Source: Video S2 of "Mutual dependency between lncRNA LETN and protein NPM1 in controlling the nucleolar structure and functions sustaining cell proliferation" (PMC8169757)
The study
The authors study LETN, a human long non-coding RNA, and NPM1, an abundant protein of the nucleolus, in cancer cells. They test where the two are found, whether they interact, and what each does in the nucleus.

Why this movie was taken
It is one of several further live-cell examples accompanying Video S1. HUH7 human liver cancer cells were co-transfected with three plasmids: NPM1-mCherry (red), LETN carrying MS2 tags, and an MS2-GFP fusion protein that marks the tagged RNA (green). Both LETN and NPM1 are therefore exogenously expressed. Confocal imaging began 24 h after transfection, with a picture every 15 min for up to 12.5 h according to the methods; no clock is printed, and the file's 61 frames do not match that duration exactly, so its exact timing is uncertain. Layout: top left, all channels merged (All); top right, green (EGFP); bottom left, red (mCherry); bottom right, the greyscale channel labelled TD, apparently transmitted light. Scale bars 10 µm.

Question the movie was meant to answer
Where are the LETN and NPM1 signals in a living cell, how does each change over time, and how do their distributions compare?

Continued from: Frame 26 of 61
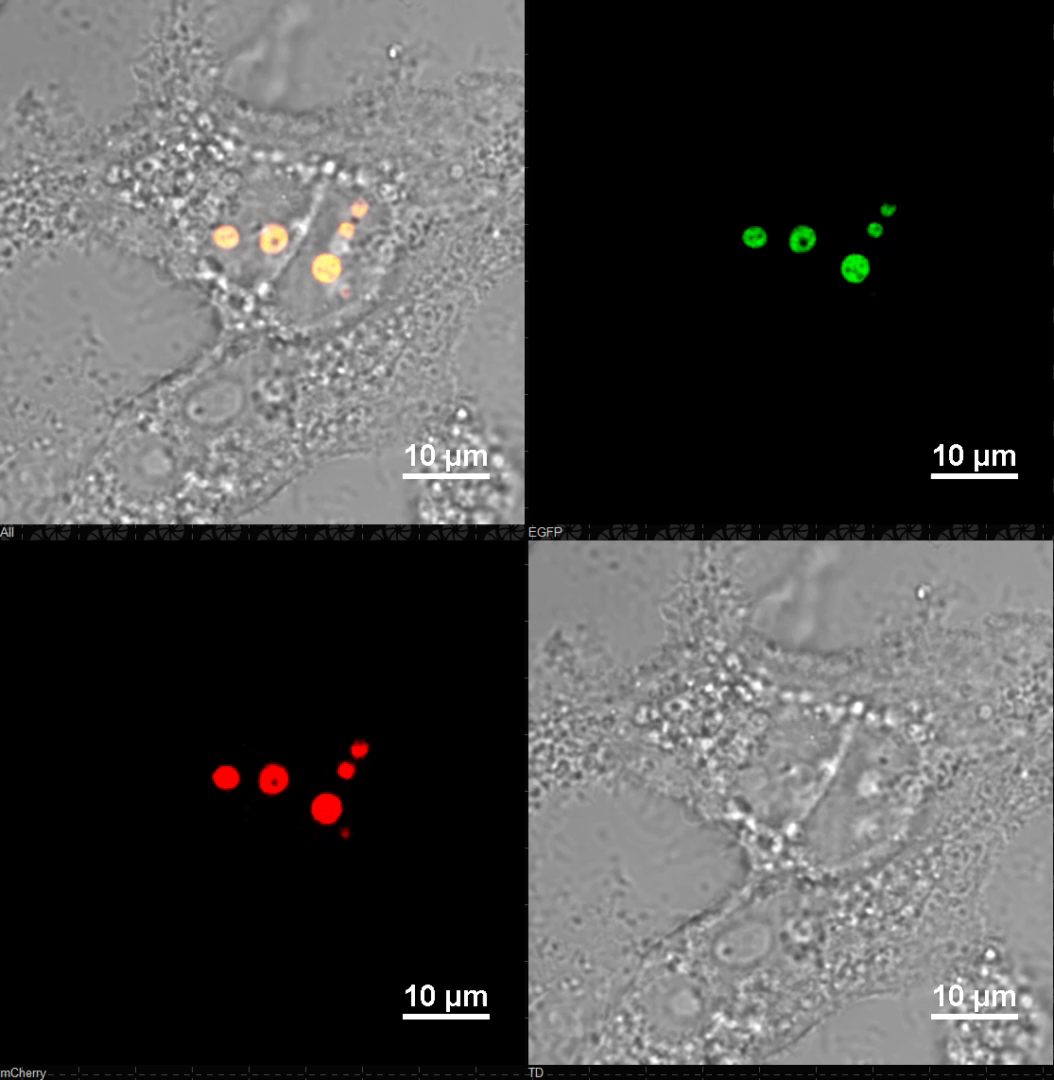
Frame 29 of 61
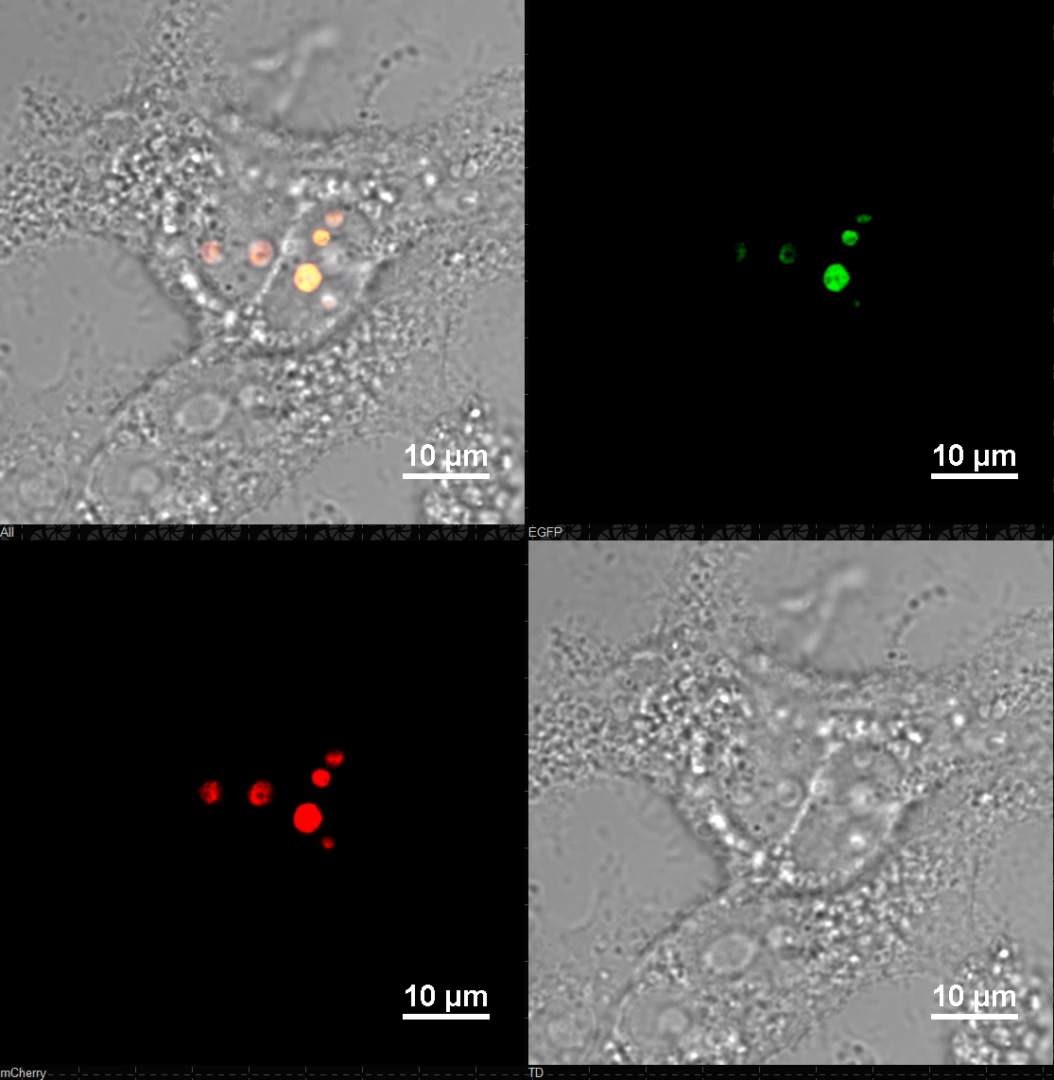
The left nucleus is probably leaving the focal plane while the right one stays in it, so the two nuclei no longer behave as one rigid unit. Both left nucleoli dim progressively in NPM1 and LETN, whereas the large and middle right nucleoli stay bright in both. Photobleaching should affect both nuclei alike. The large left nucleolus also persists as a clear round body in transmitted light, so it has not dissolved. Some loss of both molecules from it remains possible, but no nucleoplasmic signal appears.

As NPM1 drops below display saturation, the left nucleoli show internal gaps in both channels, and LETN in the larger one is a thin, broken ring. LETN again fades further than NPM1, which fits its lower display brightness as well as real loss.

The nucleoli move about 2–3 µm toward the cell's lower left. An untransfected neighbour's nucleolus moves similarly, so the adjoining cells probably shift together. The two largest nucleoli come closer, from about 7 to 6 µm. The small right body gains NPM1 but only traces of LETN.

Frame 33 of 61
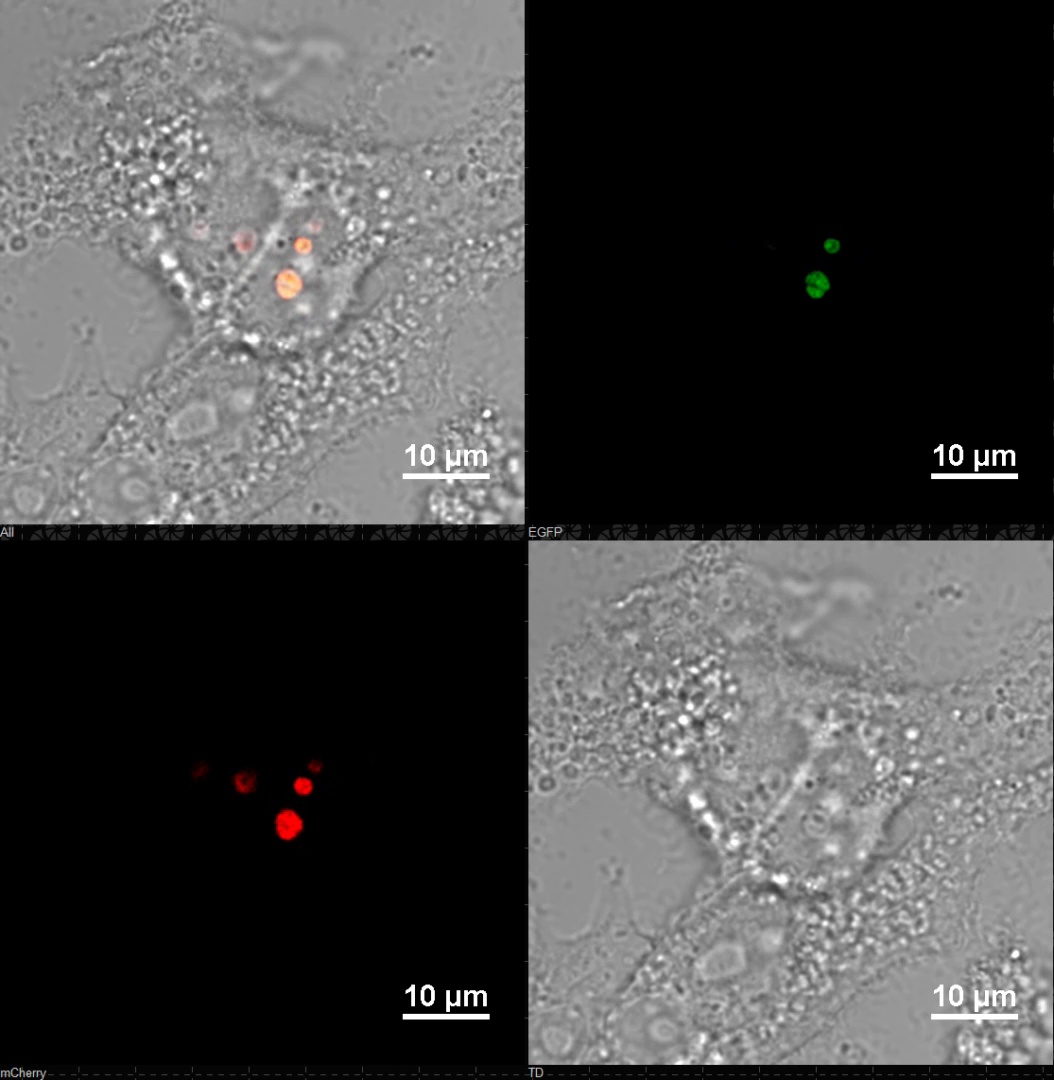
LETN and NPM1 dim together, and the fading now reaches the right nucleus. Its small body brightens briefly in both, with a discrete LETN spot, then disappears, and its topmost nucleolus also brightens once before fading to a faint NPM1 trace without visible LETN. The middle and large ones keep both molecules, but LETN ends clearly weaker in them, with gaps inside the large one that NPM1 also begins to show. In the left nucleus, LETN drops to the limit of detection while NPM1 persists faintly, recovering slightly in the large nucleolus at the end.

My view that only the left nucleus was leaving focus was too narrow; both are probably shifting in depth. The reversals argue against bleaching alone, but bleaching or real LETN loss could contribute, and the different display thresholds prevent ranking them.

The left nucleoli move up and left while the right ones move left and slightly down, reopening the gap between the largest from about 6 to 7 µm. The left pair, the boundary and the line joining the two largest nucleoli turn the same way by roughly 5–20°, but the right nucleus's own group barely turns. The pair is therefore probably being swung by cytoskeletal forces rather than spinning as one rigid block.

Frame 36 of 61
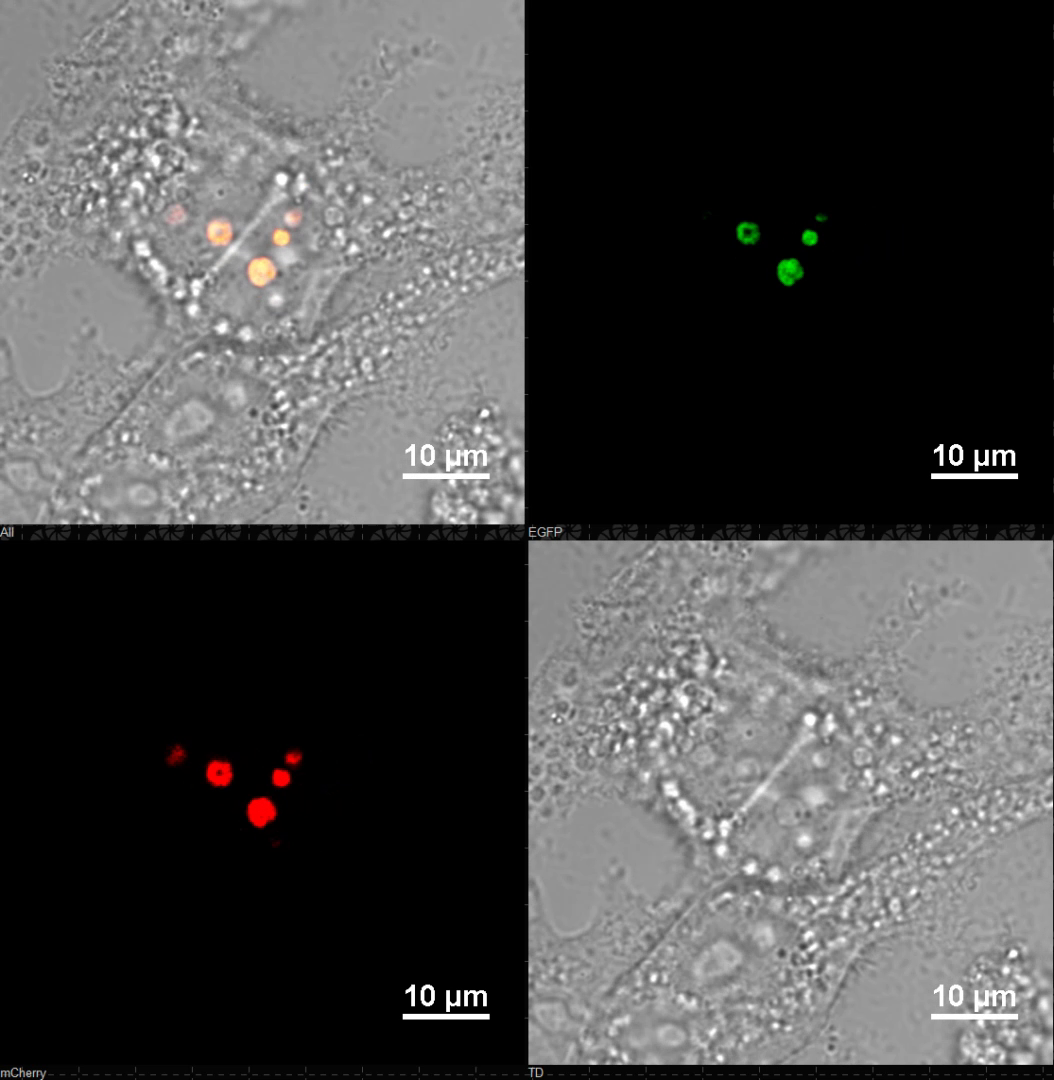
LETN returns with NPM1 to the large left nucleolus, so its near-disappearance was probably mostly a change of depth, not lasting RNA loss or bleaching. LETN reappears as a faint partial rim and then closes into a ring; NPM1 brightens around the same small central pocket. The boundary between the nuclei also sharpens, which fits a focus shift. A pocket depleted of both molecules supports an interior region distinct from the shell they share, possibly fibrillar.

Recovery is uneven. The lower left nucleolus regains some NPM1 but almost no LETN, and LETN in the topmost right one returns and then fades to a trace. The small right body regains only faint NPM1, now over a refractile body; these dim bodies still cannot show separation.

All five main nucleoli travel about 2.5–3.5 µm toward the granular end with spacing nearly unchanged, while an untransfected neighbour's nucleolus barely moves. Both nucleolar groups and the boundary also turn the same way by roughly 5–8°, so the cytoskeleton is probably carrying and turning both nuclei as one unit again.

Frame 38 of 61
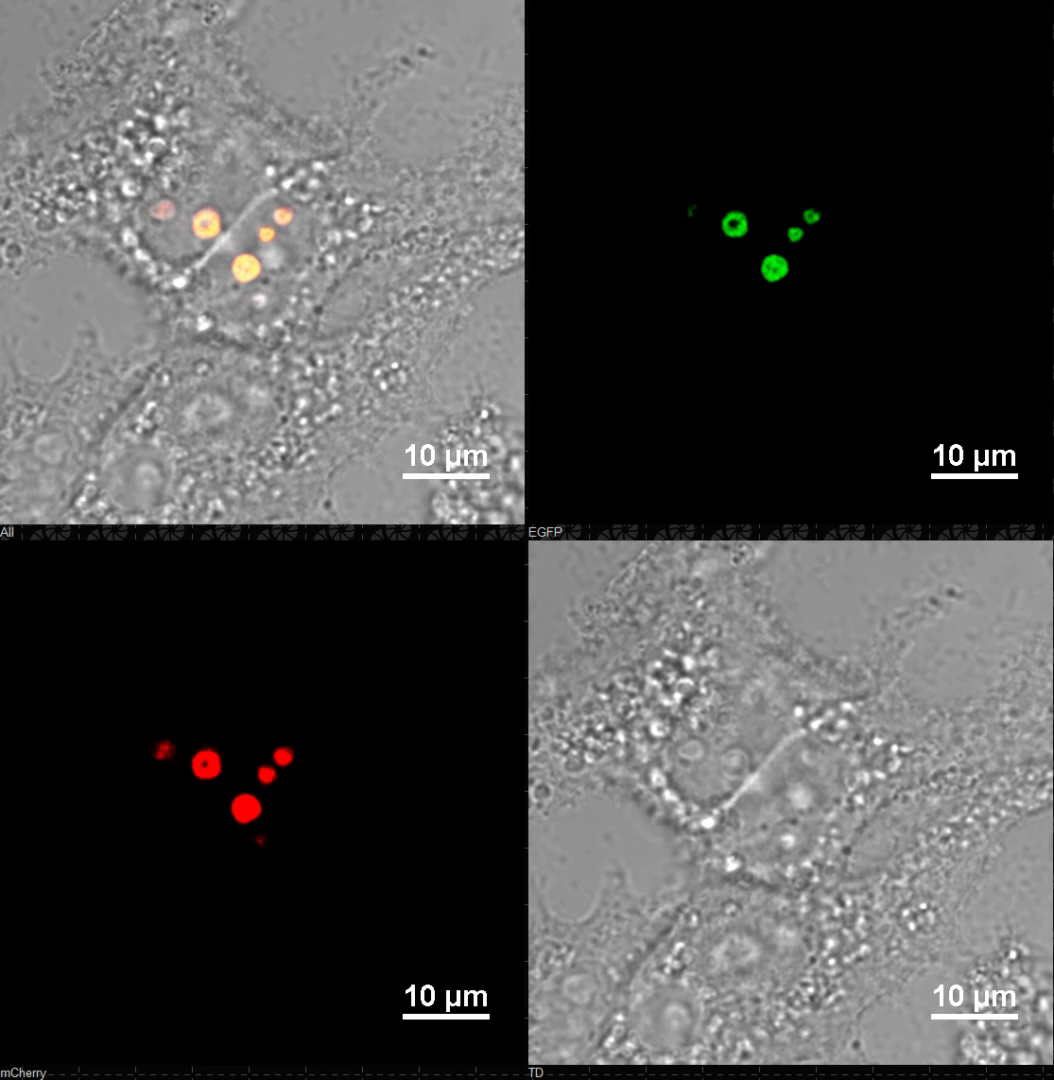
LETN returns together with NPM1 to the topmost right nucleolus, so its last fade was probably not lasting RNA loss. Both signals strengthen step by step, LETN from a trace to a small rimmed body. The large left nucleolus also gains both, its LETN ring thickening around the same pocket. The middle right nucleolus shrinks slightly in both, so a tilt or depth shift explains this better than rising expression.

The lower left nucleolus stays patchy in NPM1 with only a fleck of LETN, yet transmitted light shows a distinct round body there. That argues against dissolution, though not against lower LETN content. The small right body brightens briefly in NPM1, still without visible LETN.

The large right nucleolus becomes rounder, by relaxation or turning. The group moves about 1–2 µm further toward the granular end while untransfected neighbours' nucleoli move roughly 2–2.5 µm in other directions, and the straight boundary between the nuclei bends. Cell-generated forces are therefore probably still displacing and deforming this region.

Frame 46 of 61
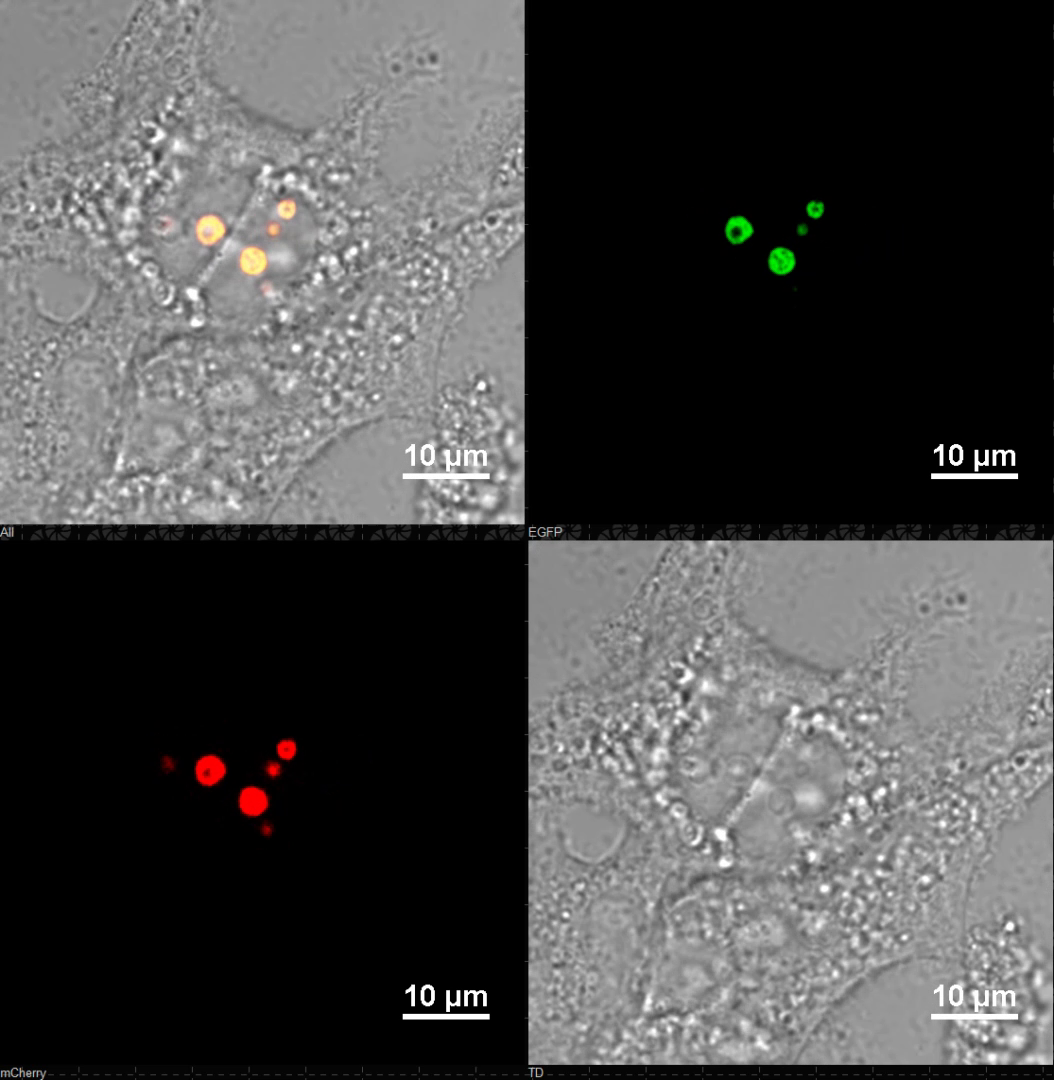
The pair of nuclei is swung round and probably tilts, and LETN stays with NPM1 as different nucleoli pass through focus. The left pair moves down about 1–1.5 µm while the right group moves up and away from it by about 1 µm. The boundary between the nuclei, the left pair and the line joining the two largest nucleoli swing the same way by roughly 10°, while the right nucleus's own group keeps its orientation. The boundary also straightens.

The lower left nucleolus first regains NPM1 and a patch of LETN, then loses LETN and most NPM1, although transmitted light still shows its round body. As it fades, the topmost right nucleolus strengthens in both. That opposite change fits tilt better than bleaching, and the brief LETN return weakens the case for lasting RNA loss. The middle right nucleolus also shrinks in both.

The topmost nucleolus now has a central pocket in both channels. The large left one keeps its pocket, now off-centre in both, by internal rearrangement or turning. The small right body brightens once in both channels, then returns to faint NPM1 with barely a trace of LETN.

An untransfected neighbour's nucleoli travel about 3–4.5 µm toward this cell as its far margin becomes a sharp concave arc, so neighbour movement may help displace the nuclei.

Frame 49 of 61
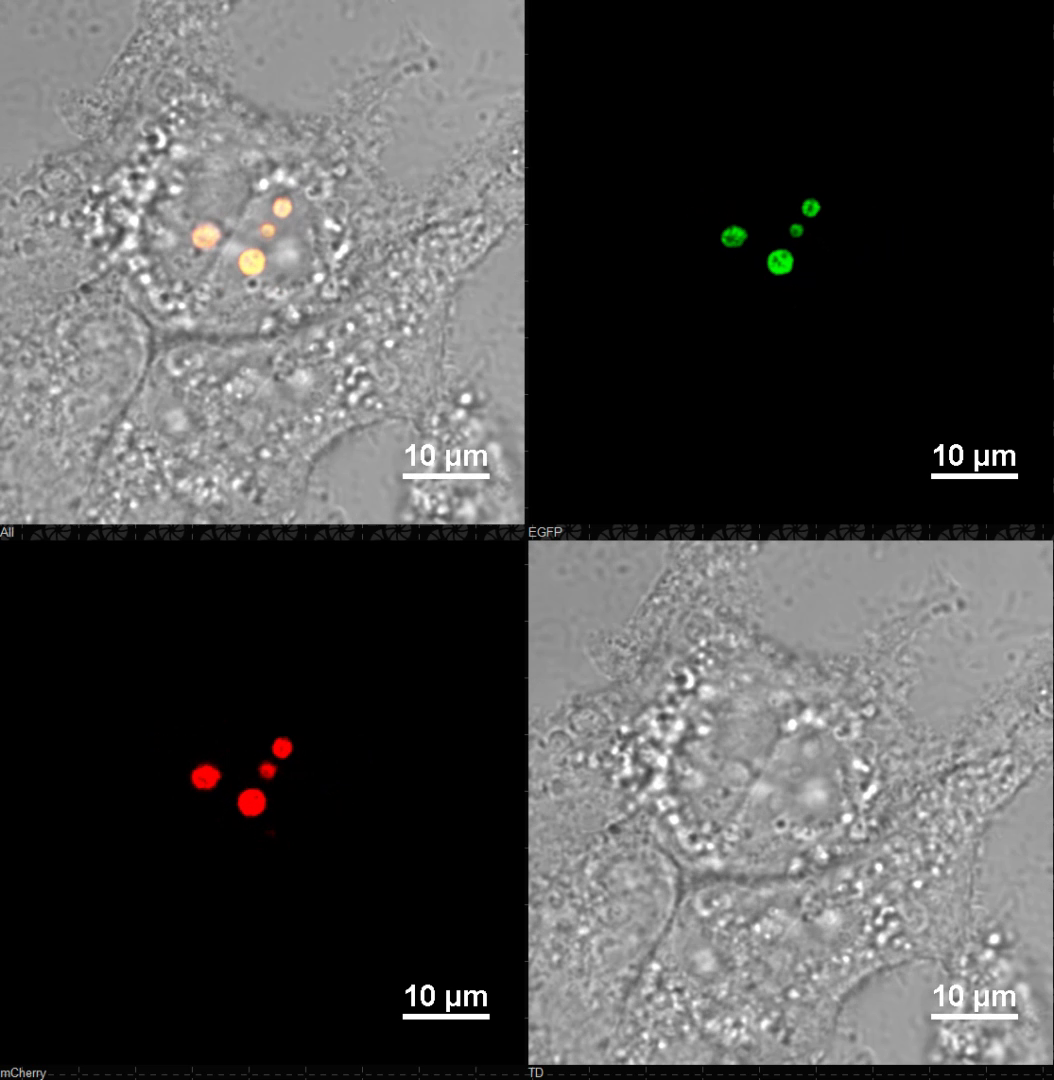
LETN stays with NPM1 as the nuclei turn slightly and different depths of their nucleoli come into view. The middle right nucleolus gains both molecules and its LETN is now distinct, while the large left one moves about 1 µm, flattens and shows weaker, patchier LETN without its clear round pocket; NPM1 keeps a small dark spot there. The topmost nucleolus keeps a shallower pocket in LETN, where NPM1 is nearly uniform at a display close to saturation. The lower left nucleolus drops below detection and the small right body nearly does. The boundary between the nuclei blurs as neighbouring nucleoli sharpen, so tilt and a depth change are likelier than dissolution or lost pockets, though real remodelling of the large left nucleolus is possible.

The right group and the line joining the two largest nucleoli turn the same way by roughly 5–7°, with those two still about 6 µm apart; only one left nucleolus remains visible, so the left nucleus's own turning cannot be judged. Meanwhile the left neighbour fills a cell-free gap, and sharp borders now meet where three cells join. Their changing contacts may be adding to the forces on these nuclei.

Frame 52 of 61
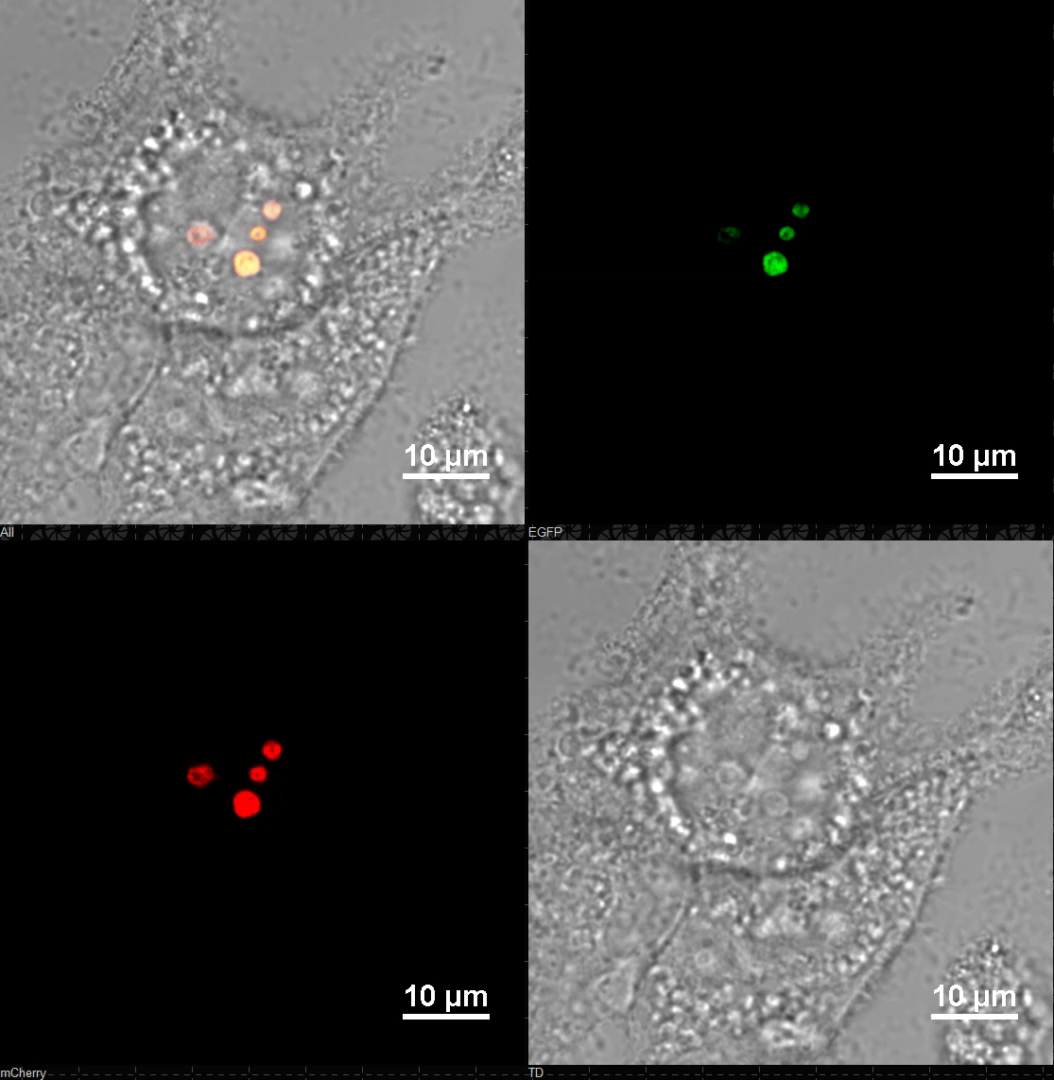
The pair of nuclei probably keeps tilting, taking the large left nucleolus out of focus again. After a slight rise it dims in both molecules, LETN down to a thin broken patch while NPM1 shows an enlarged, irregular pocket. The body persists as a clear round outline in transmitted light, and the large right nucleolus stays bright in both, so dissolution or general bleaching is unlikely. The middle right nucleolus keeps both molecules and its LETN now forms a small ring. The topmost one brightens briefly and then dims in LETN, its pocket now visible in NPM1 as well, as expected once NPM1 falls below display saturation.

The lower neighbour draws in its side. Its bridge to the granular cell narrows and then is gone, and its concave arc becomes a straight edge bearing fine spikes, probably retraction fibres or filopodia. Losing an attachment under tension would do this. Yet the labelled nucleoli move only about 0.5–1 µm, which weakens the idea that the neighbour strongly drives them.

